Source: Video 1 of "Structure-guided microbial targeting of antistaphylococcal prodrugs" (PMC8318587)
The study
The authors look for the Staphylococcus aureus esterases that activate carboxy ester prodrugs, and compare which ester groups are cut by these bacterial enzymes and by human and mouse sera.

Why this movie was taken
Tests with purified enzymes may not reflect live cells, so four pro-fluorescent ester substrates were each supplied to living bacteria; this movie is for substrate 1O. S. aureus (strain not stated for this experiment) in early exponential growth were loaded in a microfluidic chamber at 37°C and imaged by epifluorescence with a 100× objective and GFP filters. Green is cell autofluorescence before substrate, plus fluorescence released when an esterase cuts the substrate. PBS flows first; at 10 min the flow is switched, over 2 min, to PBS with 1% DMSO and 10 µM substrate. Images were taken every 2 min with constant exposure. Single panel; the printed clock runs from 0 to 36 min in the frames supplied, and "+ 1O" is the substrate label. Scale bar 5 µm. The central square and discs are not named in the paper.

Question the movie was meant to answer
Does fluorescence in the bacteria change after substrate 1O is supplied, how fast, and is it similar from cell to cell?

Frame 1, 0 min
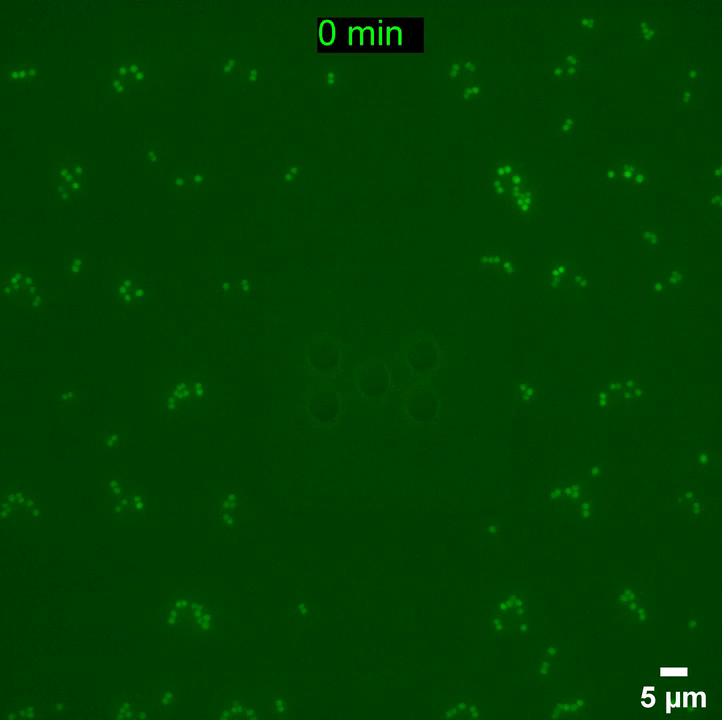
The living parts here are *Staphylococcus aureus* cocci, each about a micrometre across, lying singly, in pairs and in small clusters. This species divides in successive perpendicular planes and daughters often stay attached, which explains many of the close groups. The repeated arcs of cells at regular spacing more likely reflect where the chamber holds them.

The experiment probes the esterases these cells already carry, since PBS offers no carbon source and should support little growth. Substrate 1O must cross the porous peptidoglycan wall and then the membrane to reach a cytoplasmic esterase. The study's candidates, GloB and FrmB, are thought to act there. Cutting the ester unmasks the fluorophore, so a cell's signal will reflect substrate entry, cleavage and product retention together, not enzyme activity alone.

At 0 min the cells are in PBS, ten minutes before the switch begins, so their faint glow is autofluorescence, probably largely from oxidised flavins. Nearly all cells stand only modestly above the surrounding medium. They already differ somewhat: cells in the tightest cluster look brighter, partly because neighbours' light overlaps. That spread is the baseline for judging later cell-to-cell differences. The central discs give no cell-like signal and are probably chamber structures.

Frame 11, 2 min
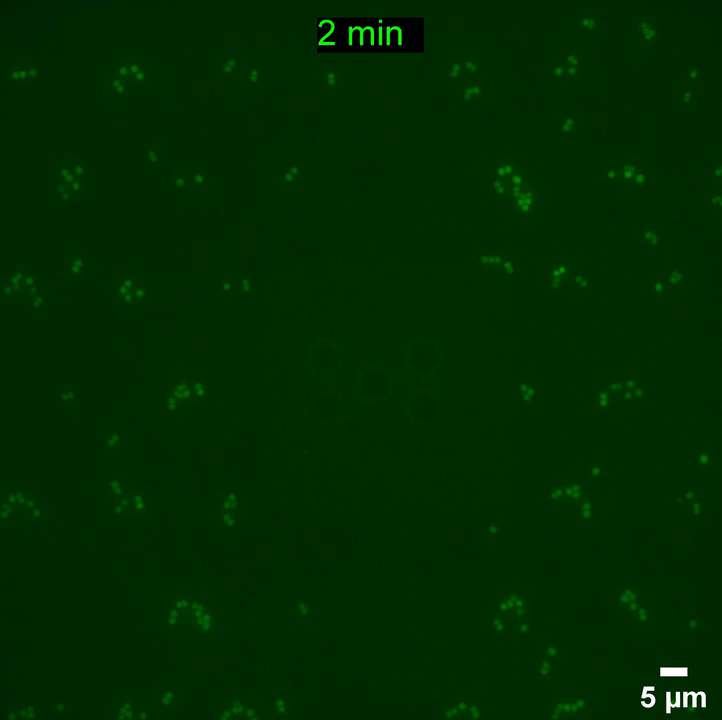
The cells' ester-cutting chemistry is still untested at 2 min, because no substrate has been supplied, so the dimming here cannot report esterase activity. The medium loses about a third of its signal between the two time points, across the whole field, and the cocci's own excess over the medium falls by roughly a fifth. A loss in the cell-free space cannot come from cell metabolism alone. Probably some fluorescent growth medium left from loading is being washed out by PBS, or the excitation light is bleaching medium and chamber material. Because the cells fall even after the medium is subtracted, rinsing of the surroundings is not the whole story: bleaching of cellular flavins, or a small drop in illumination, probably adds to it. The companion movies with other substrates show the same early fall of the medium in PBS, so it belongs to the start of imaging and rinsing, and not to 1O.

The cocci keep their positions and grouping, with no visible division or detachment, as expected over two minutes in PBS. The 0 min glow is therefore a poor baseline on its own: later change should be judged against the surrounding medium and the last frames before the switch.

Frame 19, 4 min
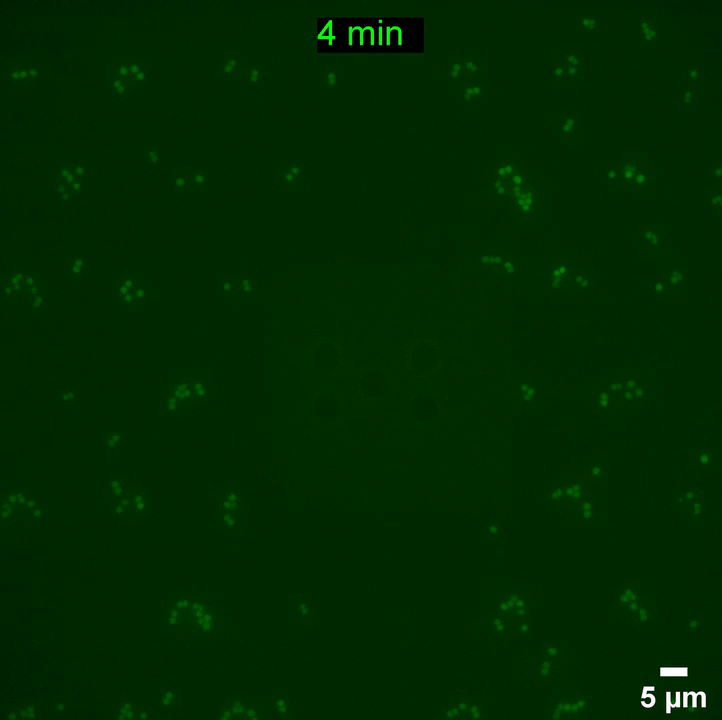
The cocci approach a steady autofluorescence, still with no substrate to cut. Their excess over the medium falls by only about 8% from 2 to 4 min, against about a fifth in the first interval, and the brighter and dimmer cells keep their ranking, so the spread between cells is a stable baseline and not momentary noise. The sharp early loss has therefore largely ended. That fits leftover fluorescent medium being mostly rinsed away, though a fast-bleaching component that is running out would look similar. The small continuing loss in the cells leaves room for slow bleaching of flavins.

The cell-free central square now stands out faintly from the medium around it. The square holds no bacteria, and it also stands out faintly in the companion movies before substrate, so this contrast probably comes from chamber material or depth and says nothing about metabolism.

No coccus visibly divides, detaches or moves, so the same cells can be followed through the switch at 10 min.

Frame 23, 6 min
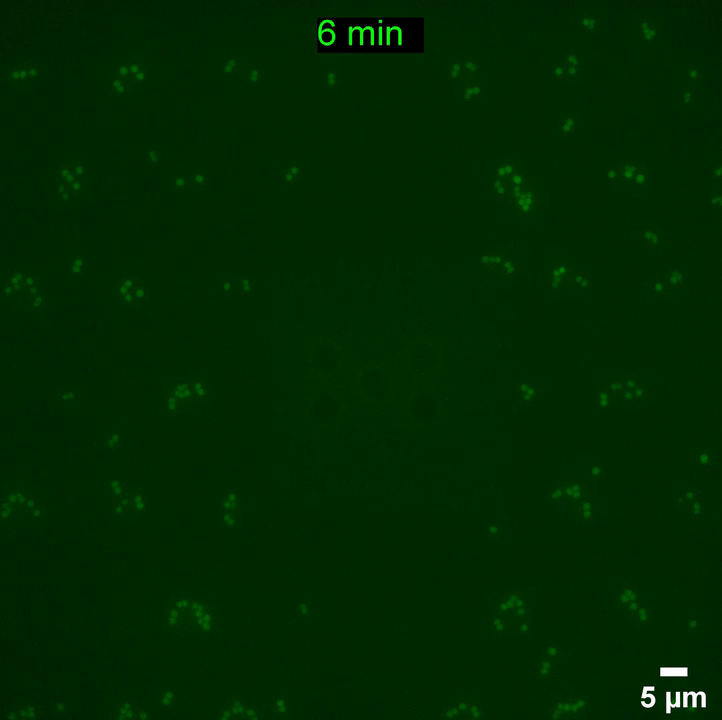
The cocci fade only slightly during a second quiet interval in PBS, still with no ester substrate to cut: their excess over the medium drops by about 4% from 4 to 6 min. The bright cluster and bright single cells stay ahead of their dimmer neighbours. The cells' own fluorophores, probably mainly flavins, are therefore not accumulating; slow bleaching or a shift in their oxidation state could give so small a loss. No coccus visibly enlarges, divides or detaches, which fits cells without a carbon source but is also too short a window to show growth had stopped.

The central square's faint contrast weakens, but it remains marginally brighter than the medium, and video compression alters contrast this low. It involves no bacteria. The cells' baseline is not perfectly flat, but its slow drift is downward.

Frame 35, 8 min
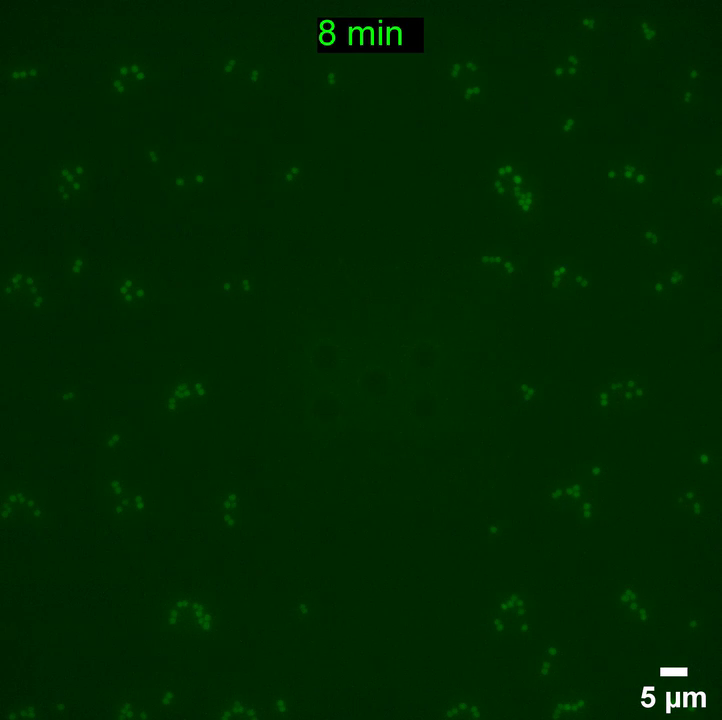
The cocci drift down by only a few per cent from 6 to 8 min, so the cells near the switch with an almost flat, slightly falling baseline in PBS. Single cells, pairs and clusters keep their rank, and none visibly divides, detaches or moves. Without substrate, the cells' own fluorophores show no upward drift, so a clear rise after 10 min would be hard to blame on ordinary flavin changes. The switch also brings 1% DMSO, which might alter membrane permeability or redox state, so timing alone would not prove cleavage. Substrate hydrolysed outside the cells should brighten the medium, whereas product made and retained inside should raise the cocci above it.

The central square's contrast with the medium remains faint and at the level that video compression alters, so it carries no information about bacterial activity.

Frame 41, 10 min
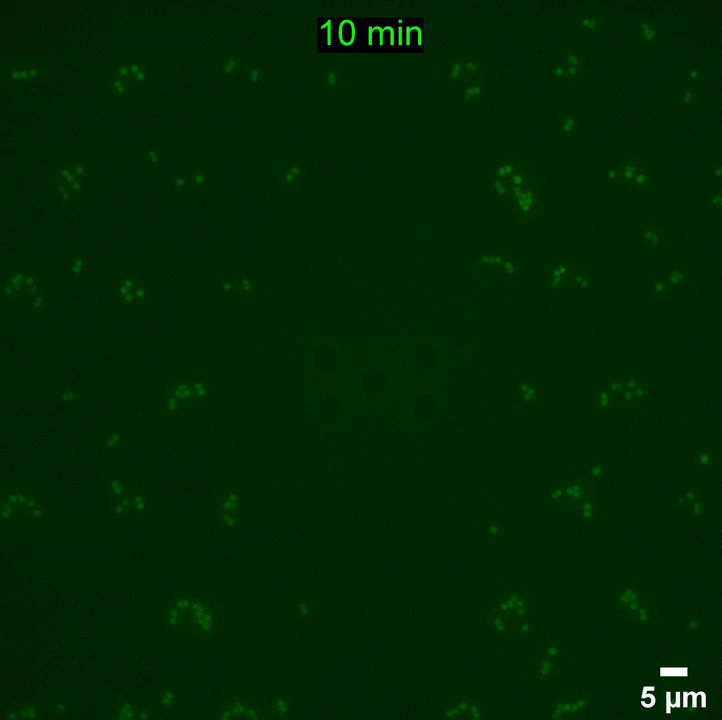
The cocci reach the scheduled switch still at their PBS autofluorescence: from 8 to 10 min, single cells, pairs and clusters change by no more than a per cent or two and keep their rank, and the medium does not brighten. Since 4 min the cells have lost only about 8% of their excess over the medium. No cleavage is detectable yet, which is expected because the exchange only begins at 10 min and takes two minutes to complete. This image therefore serves as the last baseline and says nothing about how fast the esterases are. Because substrate concentration will climb during the exchange, the first part of any rise would reflect delivery as well as entry and hydrolysis, and cells could differ slightly in when substrate reaches them.

No coccus visibly divides, detaches or moves, so the same cells can be compared before and after substrate. The central square's edges are still only faintly visible, which reflects the chamber and compression, not the bacteria.

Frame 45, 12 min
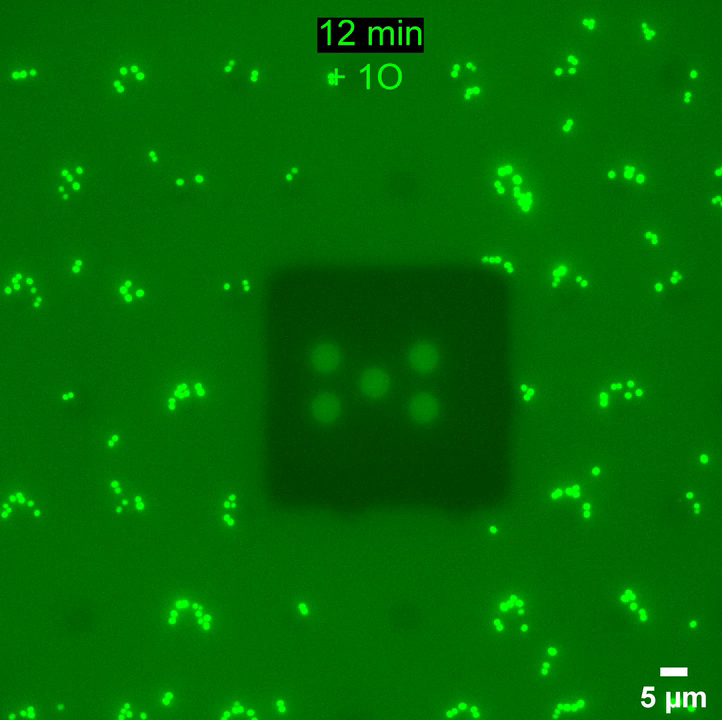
Within the two-minute exchange, the cocci go from autofluorescence to strong fluorescence, as expected if 1O enters quickly and esterases already present in the cells cut it. Their excess over the medium rises at least 3.6-fold, and probably about fivefold judging from the unclipped edges of isolated cells, so added background alone does not explain it. DMSO, the change of flow or flavins are unlikely to produce such a rise: in the companion movie with 9C, the same kind of switch leaves the cells at autofluorescence.

Of roughly 160 cell-like spots seen in PBS, all but one brighten. The exception is a small, faint spot near the field's right edge, level with the square's lower edge, which keeps its weak PBS glow. It may be debris, or a dead or leaky cell that cannot make or hold product.

The medium brightens too, nearly evenly, even far from cells. Free product probably arrives with the flow, from spontaneous hydrolysis or impurity, though leakage from cells could add. With substrate 3C the medium stays dark while cells brighten, so the cell-free signal depends on the substrate. Some cellular signal could still be product taken up from outside.

About nine in ten cells now reach the display limit, which makes them look larger and hides differences between them. The dark square probably displaces fluorescent fluid, while its brighter discs probably hold some.

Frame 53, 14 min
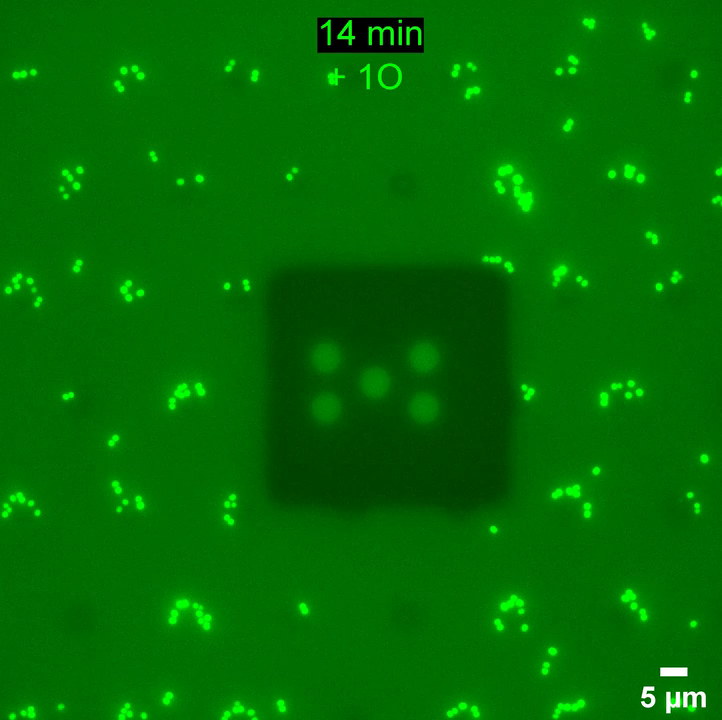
The cocci hold their bright signal from 12 to 14 min with little visible further gain, so most of the visible response falls within the exchange itself. About nine in ten cells reach the display limit at their centres, which could hide a continuing rise, but the unclipped edges of isolated cells are also unchanged for the population. The tightest cluster, above the square's upper right corner, is a local exception: its glow above the medium grows by about a quarter, so some crowded cells may still be gaining product. Flow keeps renewing the substrate, so running out of it is an unlikely cause of the plateau. If the esterases are still cutting and product is retained, the signal should keep climbing. A true plateau would therefore suggest that leakage, efflux or bleaching now balances production, or that product has equilibrated between cell and medium.

The medium rises by only a few per cent, as expected while the exchange is completed, and gives no sign of product from the cells accumulating outside under flow. Dimmer cocci remain beside brighter ones, but clipping prevents ranking the brightest. No coccus visibly divides, lyses or detaches.

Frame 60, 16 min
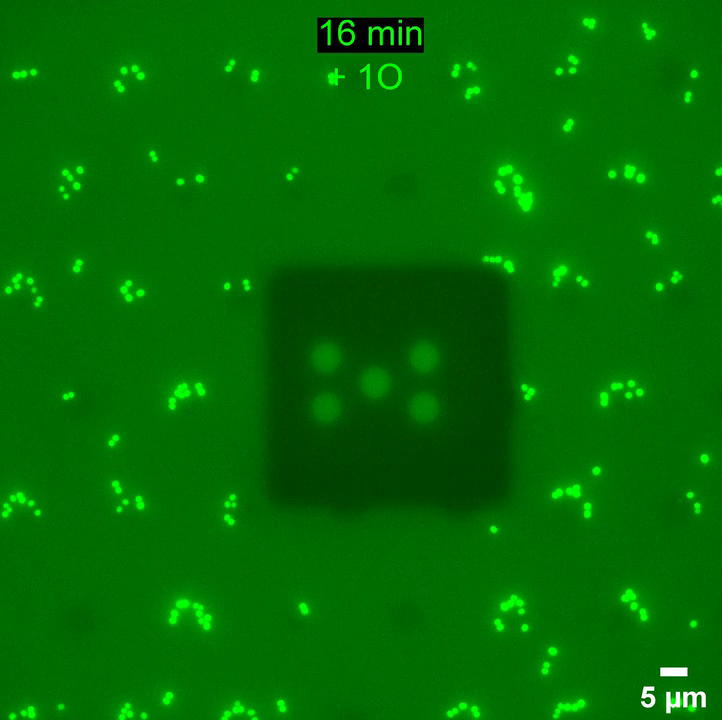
The cocci hold their fluorescence for a second interval after the exchange, which strengthens the case for a steady state over a response still in progress. Only about five of the roughly 165 cells stay clearly below the display limit, so the most useful evidence comes from the unclipped edges of isolated cocci, which change by no more than about 2% across the population from 14 to 16 min. The glow around the tightest cluster is now level as well. Slow cleavage with full product retention should have raised both, so product loss or bleaching probably matches production, or product has equilibrated with the medium. A small continuing rise in clipped cells cannot be excluded.

The persistent dimness of some cocci could reflect smaller cell volume, slightly different focus, or real differences in uptake, esterase content or retention. The medium stays level too, so free product in the supply is not visibly building up. No coccus visibly divides, lyses or detaches.

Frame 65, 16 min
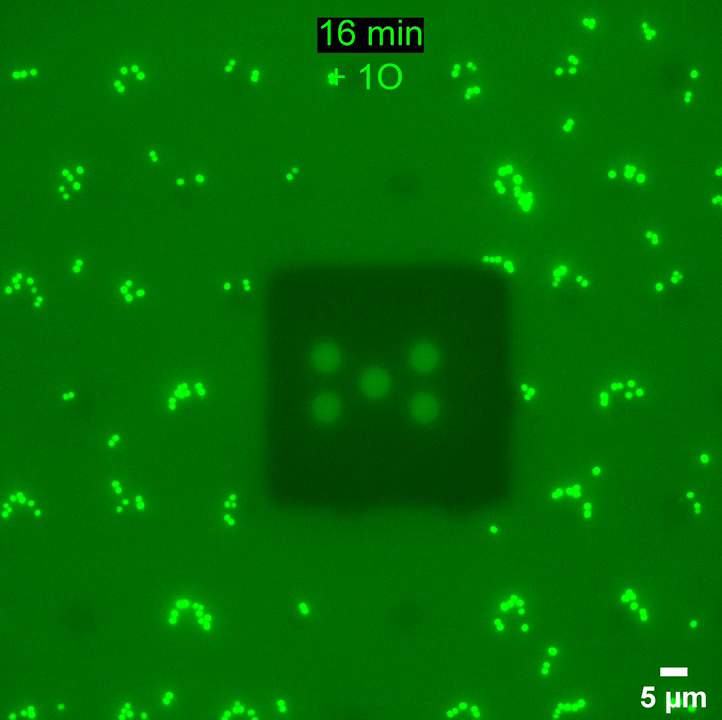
The cocci show no biological change here, because the clock still reads 16 min and images were taken only every two minutes, so this is almost certainly the same exposure shown again. Every cell keeps its place and brightness, bright or dim, and the medium stays level, but this cannot count as further evidence that product formation and loss are in balance. The case for a plateau still rests on the 12, 14 and 16 min images alone, and the next real test is whether the dimmer, less clipped cocci have brightened at 18 min.

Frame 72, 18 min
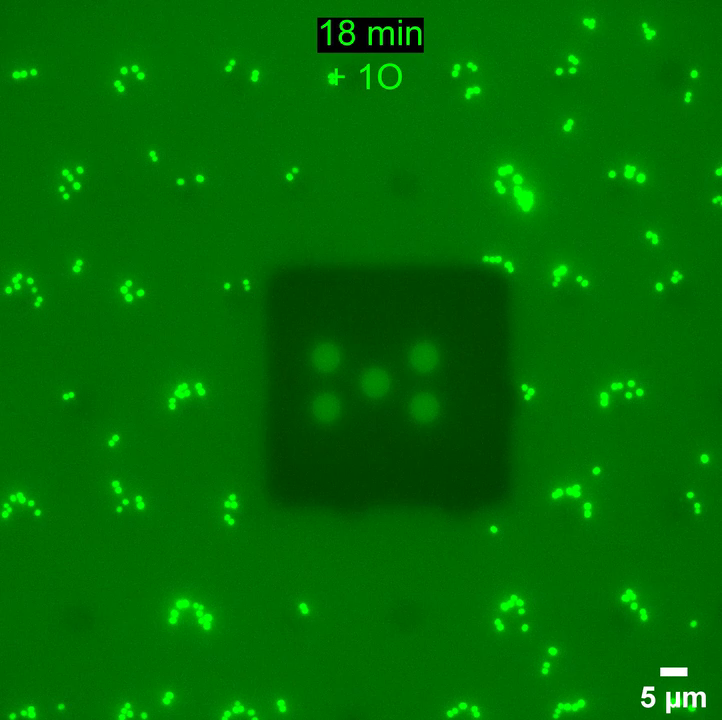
Most cocci keep a steady fluorescence from 16 to 18 min, so dimmer cells still do not catch up with their neighbours, and the population as a whole continues to look like production balanced by loss, or product equilibrated with the medium.

The tightest cluster, beside the upper right corner of the square, breaks this pattern: its lower part becomes a larger bright mass, and its glow above the medium grows by about a quarter. One small coccus in the group by the opposite, lower corner also looks fuller, as does a cell in the group above the tight cluster. In the opposite direction, the lower cell of the pair just outside the square's upper left edge dims and shrinks. Because the medium and most other cells stay level, and local changes run both ways, general substrate delivery is an unlikely cause. Cells may have been carried in by the flow, tilted or shifted through the focal plane, or those cocci may be retaining or losing product; clipping and crowding prevent telling these apart.

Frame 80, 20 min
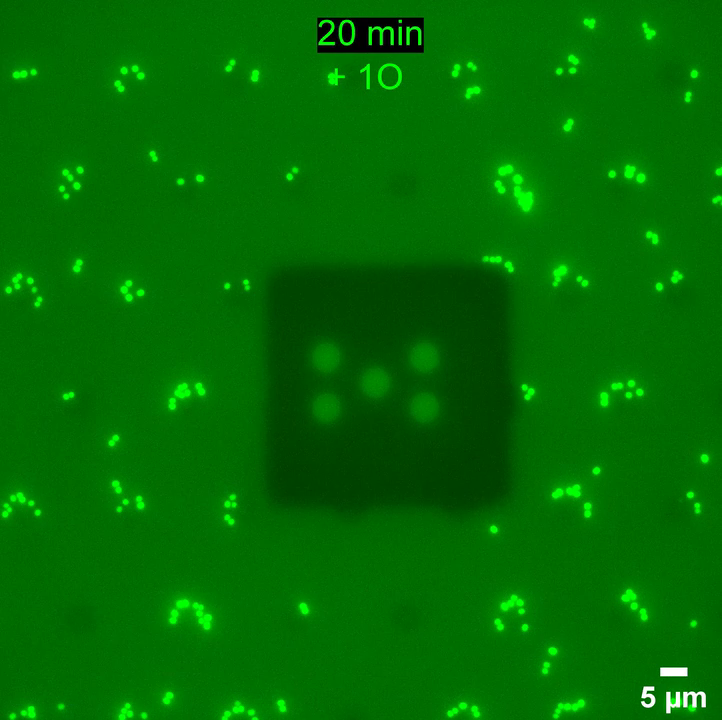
Most cocci stay at the same fluorescence from 18 to 20 min, and dimmer cells still do not catch up with brighter neighbours. Eight minutes after the exchange should have ended, the population still behaves as if product formation and loss are in balance, or as if product has equilibrated with the medium.

The tight cluster above the square's upper right corner partly reverses its 18 min change: its bright lower mass shrinks slightly, its glow narrows and its outline looks more like separate cocci. The group by the opposite, lower corner also looks a little less full. Steady extra retention of product in these cocci is therefore less likely than I allowed at 18 min. Loosely held cells that arrived and then shifted or partly washed away, or moved in focus, fit better, although a burst of product leakage could also dim them. The medium is level and the other groups keep their places, with no clear division or lysis.

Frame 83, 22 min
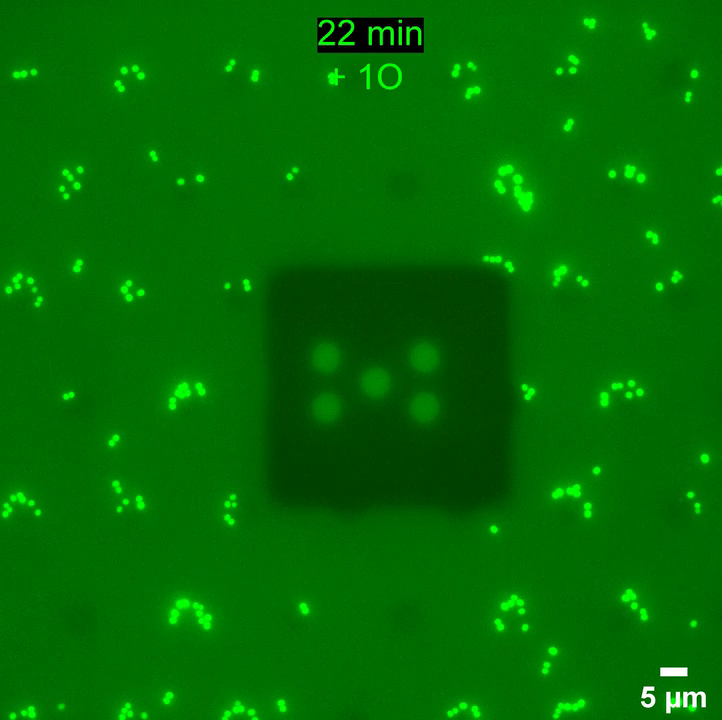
Most cocci keep the same fluorescence from 20 to 22 min, so the population stays at its plateau ten minutes after the exchange should have ended. The tight cluster above the square's upper right corner also holds its smaller 20 min form, with no return of the wide glow seen at 18 min. This fits a brief rearrangement, visiting cell or focus change there better than a continuing build-up of product.

One pair just outside the square's upper left edge is an exception: its cells, dimmer than many neighbours at 18 and 20 min, now look fuller and brighter, back to about their 14 to 16 min level, while the nearby single coccus dims slightly if anything and the medium is unchanged. A local cause is therefore likelier than a change in supply. Since the pair is regaining an earlier brightness, tilting out of and back into focus fits more simply than new uptake or retention of product, though these cannot be separated here. Nothing visibly divides, lyses or detaches.

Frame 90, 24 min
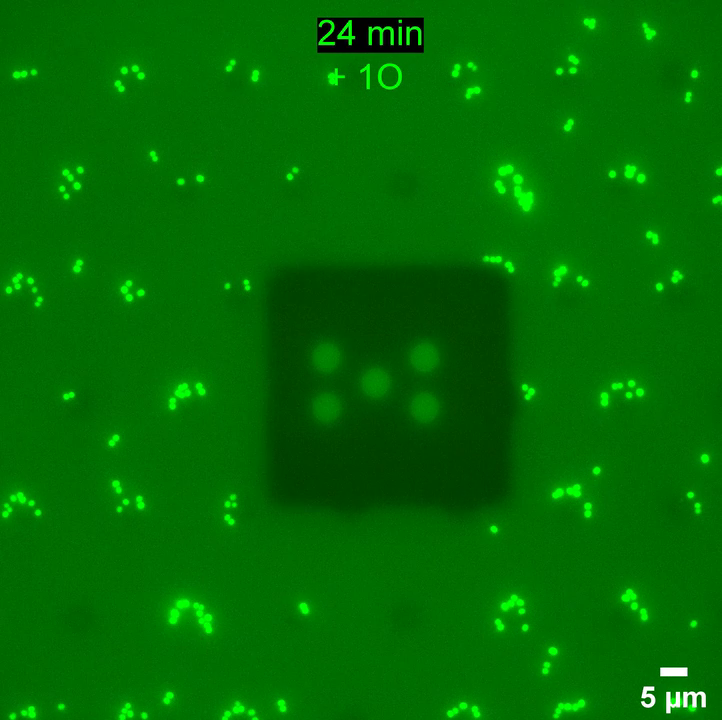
The population stays at its plateau from 22 to 24 min: most cocci and the medium keep their brightness, and dimmer cells still do not catch up, so product formation and loss still appear balanced, or product has equilibrated with the medium.

The pair just outside the square's upper left edge, which looked fuller at 22 min, is small and dim again. That reversal makes lasting extra uptake or retention of product less likely than a brief tilt or focus shift.

In the arched group below and left of the square, the cocci at the right-hand end now reach about one cell width further out. Two minutes is too short to grow a new coccus, especially in PBS. The end cells may have swung outward in the flow, or a loose cell may have lodged there. Already-divided daughters snapping apart is also possible: in other work *S. aureus* separates within milliseconds, but no snapping is resolved here.

